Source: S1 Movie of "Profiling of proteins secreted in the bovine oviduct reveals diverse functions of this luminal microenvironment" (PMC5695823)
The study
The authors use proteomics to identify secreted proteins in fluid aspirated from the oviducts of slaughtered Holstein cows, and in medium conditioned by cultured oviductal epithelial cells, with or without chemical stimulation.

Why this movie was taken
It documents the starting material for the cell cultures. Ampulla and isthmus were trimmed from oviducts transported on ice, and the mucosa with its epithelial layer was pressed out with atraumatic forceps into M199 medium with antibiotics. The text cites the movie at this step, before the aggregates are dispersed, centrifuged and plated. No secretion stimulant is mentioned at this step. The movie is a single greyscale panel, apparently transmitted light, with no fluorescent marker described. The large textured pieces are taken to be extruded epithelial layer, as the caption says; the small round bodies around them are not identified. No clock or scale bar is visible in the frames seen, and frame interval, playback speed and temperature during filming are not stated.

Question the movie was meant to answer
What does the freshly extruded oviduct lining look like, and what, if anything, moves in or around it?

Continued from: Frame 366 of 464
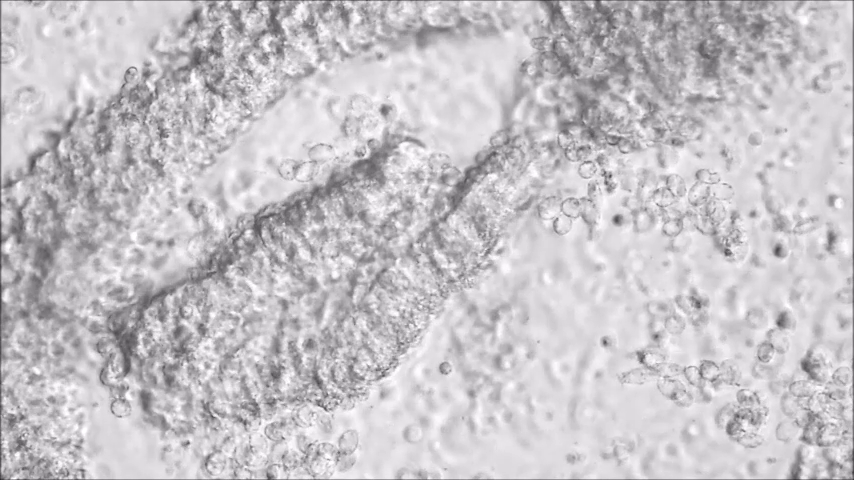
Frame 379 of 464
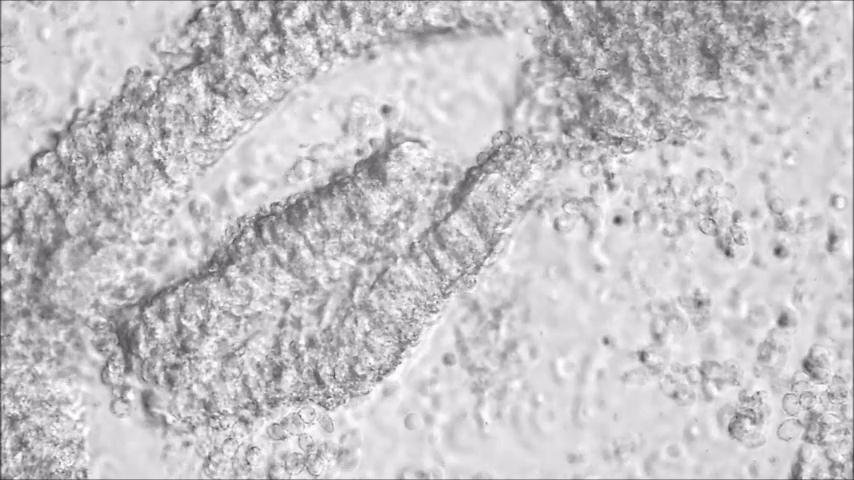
The cleft is still circulating, because the midcleft pair goes on tumbling. From lying along the cleft, its axis tilts outward at the end farther from the closed end, the same sense as before, while the two outlines close into one compact, overlapping form. The pair hardly travels. A focus shift contributes to the compact look, but the tilt builds up steadily.

Off the outer face, the clear body and the small dark one again creep obliquely along and toward the margin, by less than one clear-body diameter, while a dark speck farther out holds still. The round body near the blunt end, which had been drifting closer, now hardly moves, so inflow there has weakened or the cell has reached the tissue.

The focus shift brings out fine ribs perpendicular to the central piece's surface, ending in small bulges at the cleft-facing margin. These are probably tall columnar cells seen side-on, suggesting that the extruded epithelium has kept its palisade arrangement, although creasing could contribute. The cleft-facing border still flickers about once every three frames, so its cilia remain active.

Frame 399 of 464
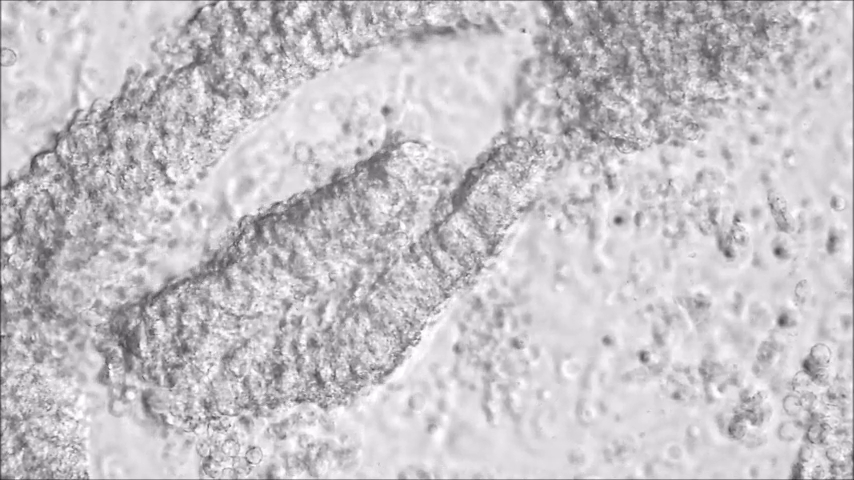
Circulation in the cleft turns the midcleft pair by about another quarter turn. One member swings up toward the upper strip while its partner swings round toward the central piece and outward, so the outline goes from compact to upright and then to two touching, thin-rimmed lobes, the upper one clearer. This is the same sense of rotation as before. The apparent outward shift is mostly one member rising as the pair turns, and the pair stays together.

On the outer side, the clear body keeps moving obliquely along and toward the margin by about one diameter, and the small dark body also advances although it is blurred, while dark specks farther out stay put. Pumping along this face therefore continues. The round body near the blunt end holds still, consistent with having reached the tissue.

The epithelial ribs soften with focus, but the sheet's margins keep their shape, so its cells remain cohesive, and the fringe on both faces of the central piece still flickers.

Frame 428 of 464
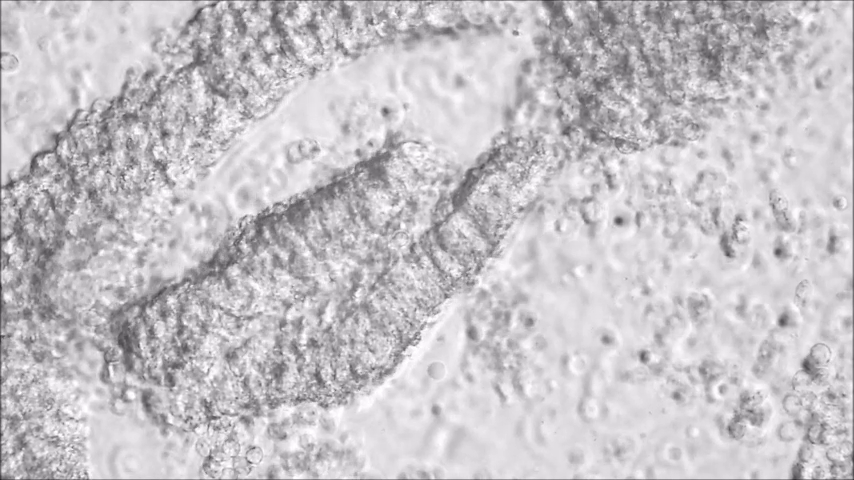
Cilia on the central piece's outer face are carrying medium along it as well as drawing it in. The clear, thin-rimmed body travels about two diameters toward the end where this limb meets the dense tissue, closing on the margin as it goes. It speeds up only gradually, by about a third over the previous interval, as expected for a body drifting into the faster layer near a beating border; a sudden change in the cilia is not needed. A small dark body takes a similar course over about half that distance, while specks farther out stay put.

The direction matches the surface run on the cleft side, away from the closed end. Cilia of oviduct multiciliated cells are known to beat in one direction along the tissue axis (PMC9680496), which could explain this, though a local convective stream may contribute.

In the cleft, the pair keeps tumbling in the same sense: the lobe nearer the central piece rises until the two lie along the cleft and then tilt past it, without clear net travel. Shear there has not stopped.

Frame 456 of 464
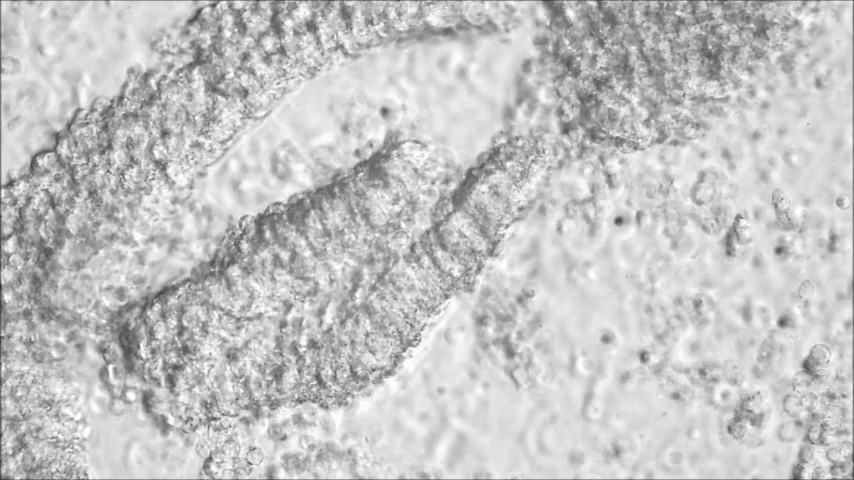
Flow along the central piece's outer face continues, a little faster than before, so cilia there are probably still pumping rather than having produced a brief burst. The clear body advances steadily by about two diameters, again toward the dense tissue, while closing on the epithelium. Flow therefore still combines transport along the face with inflow toward it.

The small dark body, farther from the tissue, covers less than half that distance before blurring. A granular cluster off the same face also shifts toward the dense tissue, by about a third to a half as much, while debris well away from the tissue does not move at all. Motion that weakens with distance from a flickering border fits ciliary drive and argues against bulk drift, although differences in depth or a local convective stream could still contribute.

In the cleft, the pair turns on toward upright, in its usual sense, before a late focus shift blurs it. The same shift blurs the clear body, so its contact with tissue cannot be judged. The large pieces remain cohesive.

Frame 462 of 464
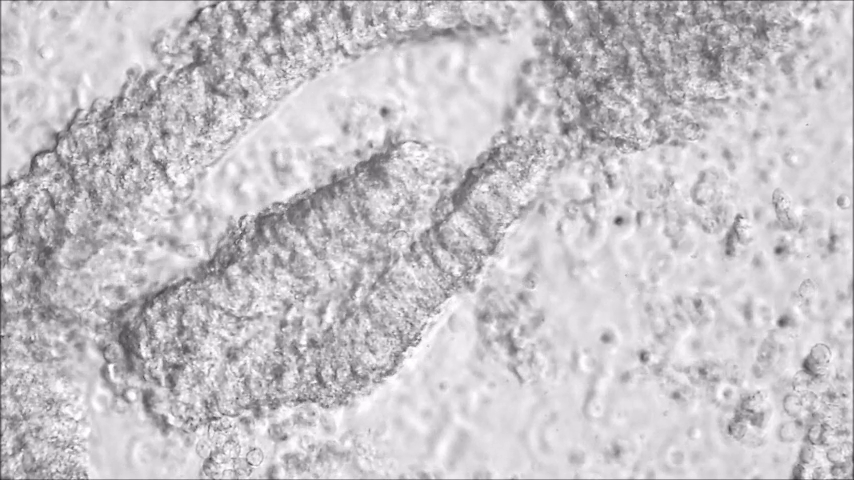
The epithelium shows no clear change of form over these six frames. The large pieces hold their shape and position, and so do the dark bodies farther out. Near the central piece's outer face, the clear body followed earlier is too blurred to track. At its recent pace it would have moved only a fraction of its diameter, so this does not show that flow has stopped. In the cleft, a faint oval outline sharpens near the closed end without travelling, as a gradual focus change would produce. The central piece's cleft-facing border still flickers as strongly as before.

Near the end of the movie, the lining remains cohesive, with its columnar ribs and bulging margin still visible. Small bodies have moved locally along and toward its surfaces while the tissue stayed put. Cilia that survived slaughter, cold transport and squeezing are the likeliest motor, because the same borders flicker rhythmically throughout. Single cilia are not resolved, and weak convection may add to the slower drifts. Nothing seen here reports protein secretion.

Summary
Oviduct epithelium lines the mucosal folds with ciliated and secretory cells; cilia help move fluid while secretory cells supply its proteins. Here the squeezed lining stayed cohesive from frame 1 to frame 462, keeping its fold-like form, and its cilia were still beating. A thin fringe on both faces of the central piece and on the upper strip's cleft-facing border flickered throughout, far more than the tissue interior or the strip's opposite edge.

The medium beside these borders moved locally and kept moving. In the cleft, bodies ran along the central piece away from the closed end (frames 27–92, again 254–269 at a similar top speed) and came back on the far side (92–157). A particle beside the upper strip moved toward the closed end (186–214), and at frame 242 opposite drifts ran at once. A touching pair in midcleft tumbled in mainly one sense, clearly so from about 92 to 186 and from 300 to 453, so circulation did not stop late in the movie.

Along the outer face, a body ran close to the margin as early as frames 27–60. Later bodies moved inward or obliquely along it (269–456), one speeding up gradually as it neared the tissue. Debris far from the tissue held still. No elapsed times can be given because the frame interval is not stated.

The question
Largely answered. Freshly extruded lining comes off as thick, densely cellular strips, surrounded by single and clustered round bodies (frames 1, 157, 366). In the other focal plane, ribs perpendicular to the surface suggest columnar cells still in a palisade (254, 379, 462).

What moves is the ciliated border and the medium beside it. The border flicker is rhythmic: about once every three frames at one cleft-facing patch and about once every five on part of the outer face, with no matching rhythm at control edges. Bovine oviduct beat frequency is measured from brightness changes of this kind (PMC7536416, PMC4832340). Single cilia are not resolved, and the frame rate is unknown and may miss strokes, so no true frequency can be given. That cilia drive the transport is an inference from its place, direction and persistence; weak convection may add to the slow drifts. Nothing shows loose bodies propelling themselves, and nothing reports secretion.

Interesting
1. Flow runs in opposite directions along the two facing surfaces of the cleft, but the same way along both faces of the central piece. Oviduct cilia are known to beat in one direction along the tissue axis (PMC9680496), so a strip folded back on itself could produce this. Confidence is moderate, since tracers differ in depth. Added beads at fixed focus, then stopping the cilia reversibly, would test it. Patches also differ in rhythm; high-speed imaging at a known rate and temperature would show whether that is real or an effect of sampling.

2. Small rounded bulges line the central piece's margin (254, 379, 462). They could be domed secretory-cell tips, blebs from squeezing or adhering debris. I am unsure which. Staining for cilia (acetylated tubulin) and the secretory marker OVGP1, with a viability dye, would tell. This matters because blebs or lysis could add intracellular proteins to the early medium.

3. The midcleft pair stays together through repeated tumbling, and a dark body peels off the central piece near frames 249–255 and is swept away. Similar thin-rimmed bodies form clusters. They may be shed epithelial cells, some with surviving junctions; blood cells or blebs are alternatives. Confidence is fairly high for loose adhesion of the pair, low for identity. Nuclear, E-cadherin and blood-cell markers, plus gentle flow or calcium removal, would test both.

